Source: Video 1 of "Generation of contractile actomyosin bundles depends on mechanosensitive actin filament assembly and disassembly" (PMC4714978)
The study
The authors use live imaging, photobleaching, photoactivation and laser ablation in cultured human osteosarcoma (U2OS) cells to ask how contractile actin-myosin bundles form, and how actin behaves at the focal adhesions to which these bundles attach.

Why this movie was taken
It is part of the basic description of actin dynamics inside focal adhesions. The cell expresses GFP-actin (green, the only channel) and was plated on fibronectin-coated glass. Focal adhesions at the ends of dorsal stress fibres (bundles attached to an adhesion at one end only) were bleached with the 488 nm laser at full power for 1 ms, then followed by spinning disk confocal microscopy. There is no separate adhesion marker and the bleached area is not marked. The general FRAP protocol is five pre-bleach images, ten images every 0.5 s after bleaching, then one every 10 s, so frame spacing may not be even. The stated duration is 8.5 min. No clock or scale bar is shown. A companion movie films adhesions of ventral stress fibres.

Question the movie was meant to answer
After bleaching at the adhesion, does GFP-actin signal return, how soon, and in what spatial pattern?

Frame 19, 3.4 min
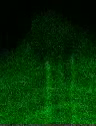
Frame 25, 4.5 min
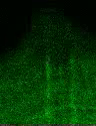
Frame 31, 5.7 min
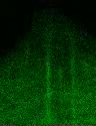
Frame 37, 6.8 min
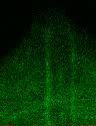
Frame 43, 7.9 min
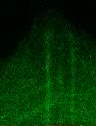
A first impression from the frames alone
Labelled actin refills the whole adhesion end before inward flow could have carried it there. Seen: a faint line covers the bleached stretch by about frames 31-37, when the transverse band has moved only about a fifth to under half of the bleached length. No narrow bright cap advances from the tip. Known: assembly only at the distal tip with inward flow should fill no more than the distance flowed. Inference: actin enters at many sites along an elongated adhesion, or exchanges into existing filaments. A further option is that the distal filaments slide faster than the arc used as the flow marker. Incomplete bleaching could add to the signal, but the stretch was nearly dark at first and the line gains strength later.

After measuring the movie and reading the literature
Bleached fibre ends refill along their length
In 2 of 2 bleached fibre ends in one cell, fresh actin reappeared dimly along the whole bleached stretch while nearby inward-flowing bands had moved less than half its length; the authors already report this as uniform recovery at the adhesion.

What could not be shown comes first. No adhesion marker is present, distal filament sliding could not be tracked, and my attempt to see a known tip-fed front in Video 7 failed. The absence of a bright advancing cap is therefore weak evidence. The count is two fibres in one cell.

Within that limit the first reader's observation stands. Both fibres lose their line on bleaching: flank-subtracted signal is at or below zero in frames 7-12. In frames 25-27 the middle of the stretch is not distinguishable from off-fibre columns. By frames 31-33 both fibres exceed the largest null value, and by frames 37-39 they do so clearly. The start is thus nearer frame 31 than 25.

Transverse bands had moved at most about 7 pixels by frame 31 and about 8-13 by frame 37, out of a bleached length near 30. Tip filling at those distances fits the stretch far worse than even filling, for example 70-74 against 11 at frames 31-33. Arc-speed transport from the tip alone does not explain the picture.

Faster sliding is harder to exclude. A tip-fed column that has already swept the whole stretch looks even, and fits it nearly as well. It would need about 2.5 to 4 or more times the arc displacement. Its level should not keep rising, yet it does, and it should carry a dark segment inward. The full-length fit is poor, although a modest dimming just inside the old edge leaves some carriage possible.

Recovery is not perfectly even. The main fibre is brighter towards its tip at frames 37-46, allowing some tip growth, but briefly shows the reverse at 34-36; the second fibre fills more near its inner edge. The main fibre regains only 0.41-0.53 of lost excess.

Frame times are uneven and likely keyframe refreshes blur the onset. The comparison with flow in the same frames survives the first problem, not fully the second.

Flanks of the main fibre recovered to about 0.8 or more when the fibre had regained 0.11-0.22, so a raw adhesion region can overstate bundle recovery. I did not find the background treatment of the published curves.

The paper already reports uniform recovery for this movie and proposes other actin populations in adhesions; its plot is a mean curve, and its model legend repeats the point. Kymographs in Figures 2 and 3 concern regions below adhesions. The flow comparison is a small addition. Distributed assembly and subunit exchange remain unseparated.

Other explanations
1) Tip assembly with distal filaments sliding faster than the arcs. For: inside the stretch, a swept distance of 32 px or more fits nearly as well as uniform filling (14.9 v 11.1; 24.6 v 22.7; 23.7 v 19.8). Against: this needs roughly 2.5 to 4 or more times arc displacement; the fitted level then still rises from 0.29 to 0.49 of pre-bleach, and the bleached segment should be carried inward, where the full-length fit is poor (139 v 35 at frames 31-33). Rows 62-68 did dim, from 47.5 pre-bleach to 26-35 late, so some inward carriage is possible. About 12%.
2) Soluble or cortical GFP-actin. It explains the flanks, which regained about 0.8-0.96 of lost signal by frames 25-27 while fibre excess regained 0.11-0.22; it does not explain the flank-subtracted line. About 5%.
3) Residual line emerging from noise: fibre excess was -2.1 (main) and -6 to -8 (second) at frames 7-12. Under 3%.
4) Video compression: affects timing and steps at frames 25 and 37; does not explain a line that persists and grows. Under 5%.
5) Focus change or a new fibre over the old one: not excluded; reappears at the same position in both fibres. About 5%.

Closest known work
Nearest, opened: PMC4714978 (source paper). Same: uniform GFP-actin recovery at dorsal adhesions in this very movie, and a similar explanation. Left as new: only the same-cell comparison with arc flow and the fibre-versus-flank separation, in one cell. PMC3312244 (review, passages opened): dorsal fibres elongate processively from adhesions; no uniform recovery in the passages read. PMC12642665 (preprint, passages opened): title concerns two actin networks at adhesions; no FRAP result in the passages returned. PMC9639824 (not opened, abstract opening only): FRAP of stress fibres with advection. PMC2063839, tried as Hotulainen and Lappalainen 2006, was unavailable, so its treadmilling result is known here only through the source paper.

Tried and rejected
Residual line: absent in both fibres. Even time axis: rejected, no flow in frames 1-16. Tip front at arc speed: poor fit. Tracking the old bleach edge: steepest step stays at row 62-63 to frame 27, except later jumps between 53 and 82, so unreliable. First fit with free flow gave inconsistent distances (1, 6, 23 and 0 px), so it gives no flow rate; it was also limited to 25 px and could not exclude fast sliding, which my first draft said too strongly (extended). Positive control in Video 7: failed.

